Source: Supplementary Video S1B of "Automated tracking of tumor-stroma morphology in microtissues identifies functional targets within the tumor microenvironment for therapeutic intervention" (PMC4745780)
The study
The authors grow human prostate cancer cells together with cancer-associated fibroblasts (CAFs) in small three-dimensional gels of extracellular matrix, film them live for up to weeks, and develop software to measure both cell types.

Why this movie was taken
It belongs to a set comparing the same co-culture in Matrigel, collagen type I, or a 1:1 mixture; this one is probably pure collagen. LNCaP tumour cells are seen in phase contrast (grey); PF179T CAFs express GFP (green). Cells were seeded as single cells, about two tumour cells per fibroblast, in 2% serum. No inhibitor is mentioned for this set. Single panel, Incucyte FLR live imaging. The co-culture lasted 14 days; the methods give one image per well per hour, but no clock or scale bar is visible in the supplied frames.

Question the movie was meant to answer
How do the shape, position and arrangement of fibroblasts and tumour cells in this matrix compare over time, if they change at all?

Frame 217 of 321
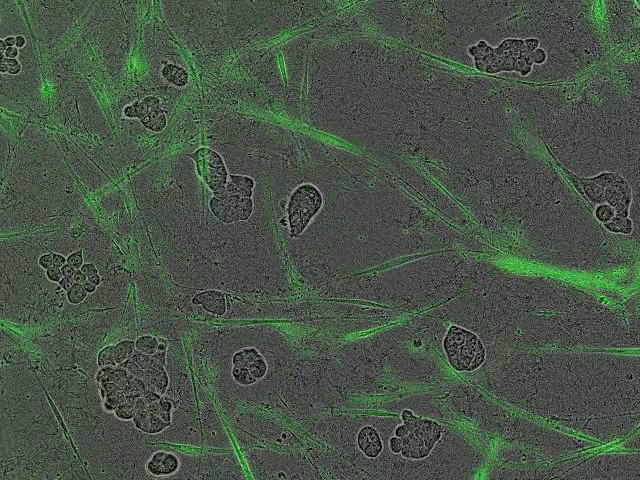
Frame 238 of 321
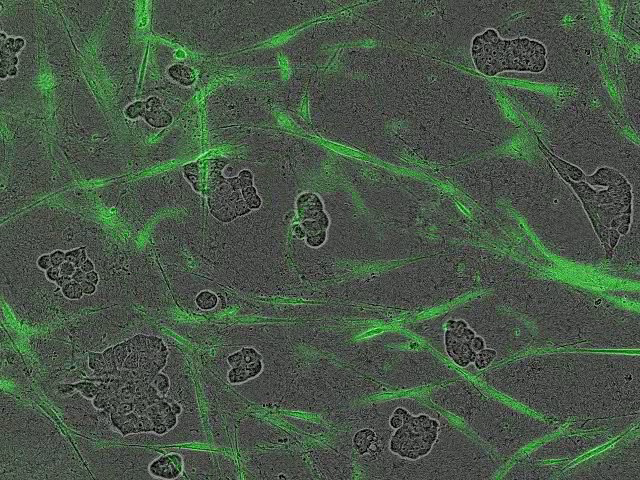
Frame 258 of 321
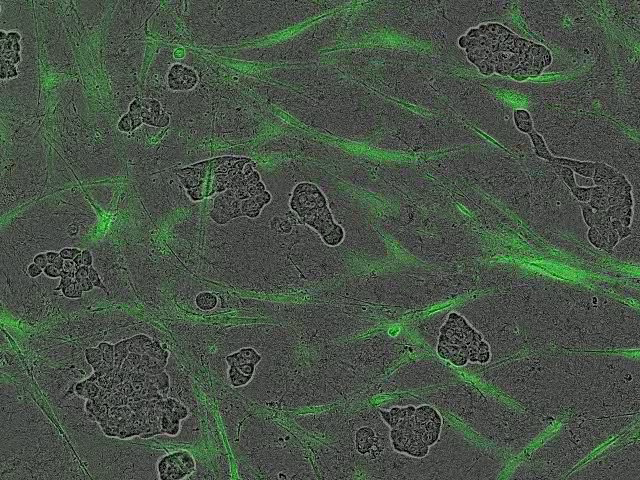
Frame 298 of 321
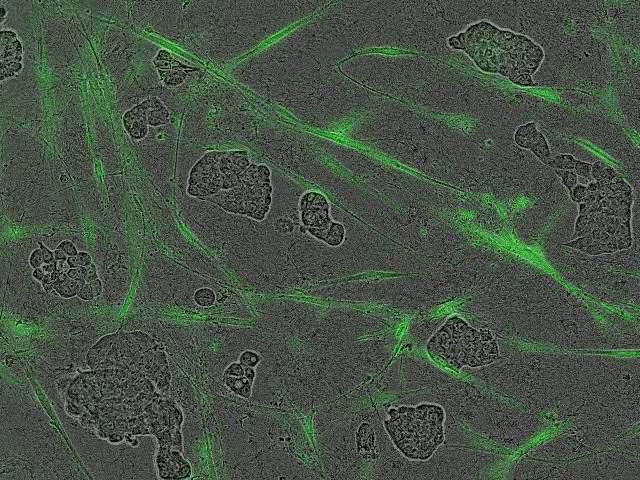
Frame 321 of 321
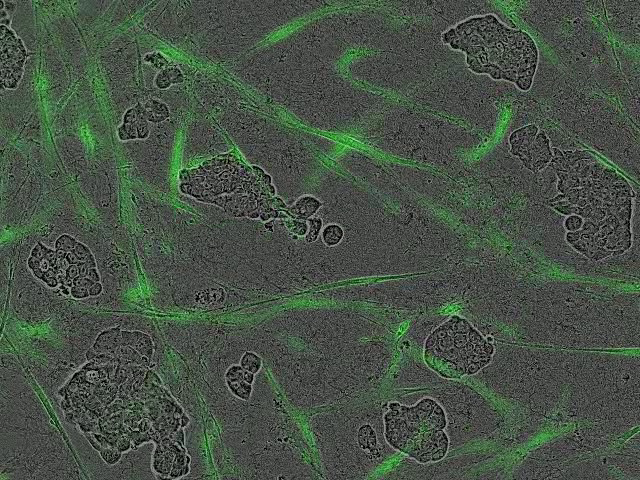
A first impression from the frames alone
Cluster loses its sharp points just as a distant branched fibroblast lets go. From frame 298 to 311 the cluster carries sharp points, the lower-left one aimed at the branched fibroblast across a gap with no clear GFP bridge. The notes place the fibroblast's abrupt loss of its body and downward arm at frames 313 to 316, and the loss of the cluster's long points by 317. The notes describe these separately; together they look like a release experiment, as if tension through the matrix or a faint process held the points. Inference: one coincidence, with a rounded (perhaps mitotic) tumour cell at the same site as a rival cause.

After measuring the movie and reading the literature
Tumour points begin shrinking before the fibroblast vanishes
In one tumour cluster, two of two sharp points began to go two to three hourly frames before a neighbouring fibroblast faded from view, so the film does not show that the fibroblast letting go released them, although the last part of one point was lost at the same time.

The tests that could prove this idea, cutting the fibroblast or tracking fibres and beads, cannot be run on this film. What can be tested is order, in one cluster with two points and one fibroblast event, imaged hourly.

The structures are real. The lower point appears at 295 and the upper at 301. Both begin to go at 312: 2 of 2, before the fibroblast body fades at 315-316. At 314, apparently a fully refreshed video frame, the lower tip is 57-68% withdrawn by two measures while about 90% of body fluorescence remains. The fibroblast's downward arm had thinned since 306 without shortening the point.

Three measurements go against me. By the ridge measure, the last 10 px of the lower point goes at 314-315, just as the body fades. The body's bright area dips slightly at 312, as withdrawal begins. One of two gel windows near the cluster was too noisy to exclude motion. A partial or two-step release therefore remains possible, at about 12-15%.

The stated gap without a bridge is wrong for 1 of 2 points: a green arm reached the cluster edge at 300, the upper point appeared at 301, and a green spot remained beneath it. The lower point formed with green nearby and outlived it. This is consistent with fibroblast contact or approach starting points, but cause is untested.

In one earlier episode (239-244) the cluster lost its longer points while the green below it did not fall. Another green process, at the upper left, moved off then, so this is only a limited comparison.

Three other movies were opened. Matrigel fibroblasts are round, s005 is too small to judge, and in s004 one cone-shaped cluster blunts slowly in direct contact as its thread thins. None shows a clear time-locked release.

The source paper's Figure 3A appears to show this very cluster in its earlier episode, and the text says fibroblasts appear to pull organoids and cells may break free. Figure 4 measures more appendages with fibroblasts and in collagen gels. The figure's 'mixture' label conflicts with this file's inferred 'collagen' label. Nothing I saw in the paper follows points after a fibroblast leaves.

Most likely (about 65%, inference) these are short-lived, fibroblast-associated protrusions that began withdrawing independently of the fibroblast's fading. Rounding of a tumour cell may explain the upper collapse. Whether the fibroblast retracted, changed depth or died cannot be told. What remains as new is a correction of timing in a single event.

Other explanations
1. Release of tension by this fibroblast, alone or finishing an earlier withdrawal (about 15%). FOR: bright-area dip at 312; ridge step of 10 px at 314-315 as the body fades. AGAINST: more than half the shortening precedes the fading; arm thinning from 306 did not shorten the point. Gel motion: in the gap the steps relative to a distant window were at most 0.6 px in 306-318, with 0.1 px at 311-312; an injected 1 px shift was recovered. Injection only tests the arithmetic. The second gap window was noisy, -1.1 px at 311-312 with outliers of 3-5 px in other steps, so a displacement near the cluster is not excluded.

2. Rounding or division at the upper site (about 15%). FOR: rounded bright-rimmed profile at 312. AGAINST: spikes return; no daughters followed; does not by itself explain the lower point.

3. Drift, focus or compression creating the event (about 5%). AGAINST: shifts at most about 1 px; order visible at 314.

Undecided: whether the fibroblast retracted, left the focal plane or died. GFP was lost, not moved, in the box. Fewer phase edges on the body from about 305 suggest another depth (inference).

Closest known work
PMC4745780 (source, opened) is nearest: same cluster, CAF-associated points, pulling, tumour cells following. Left as new: only the frame-by-frame order in one later episode, which is a correction, not a discovery.

PMC6342997 (opened at selected passages): cancer cells adhere to and migrate along fibroblast protrusions in collagen; fibroblasts act as tracks. It cites Labernadie et al. for fibroblasts pulling cancer cells via E-/N-cadherin, which I did not find or open.

PMC8375131 and PMC5390003 (search listings only): fibroblast-led migration; CAF retraction induced by colon cancer cells.

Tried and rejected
- First tip measure failed at 300, 303 and 306-307 and for the upper point; the ridge measure replaced it for the lower point. The printed label says 99.5th percentile, the code used the 97th.
- Whole-pixel gel matching was too coarse; the sub-pixel version was better in one gap window only.
- Base rate of abrupt GFP loss: strict threshold met at 10 of 219 start frames, one being 314; looser one gave 68 region hits. Both are inflated by focus changes and overlap, so no chance probability.
- A full count of point-loss episodes on this cluster was attempted by eye and not used: points are remodelled continuously in 186-245, so episodes have no clear limits.
- My earlier statement that two thirds was withdrawn at 314 is narrowed to 57-68%.

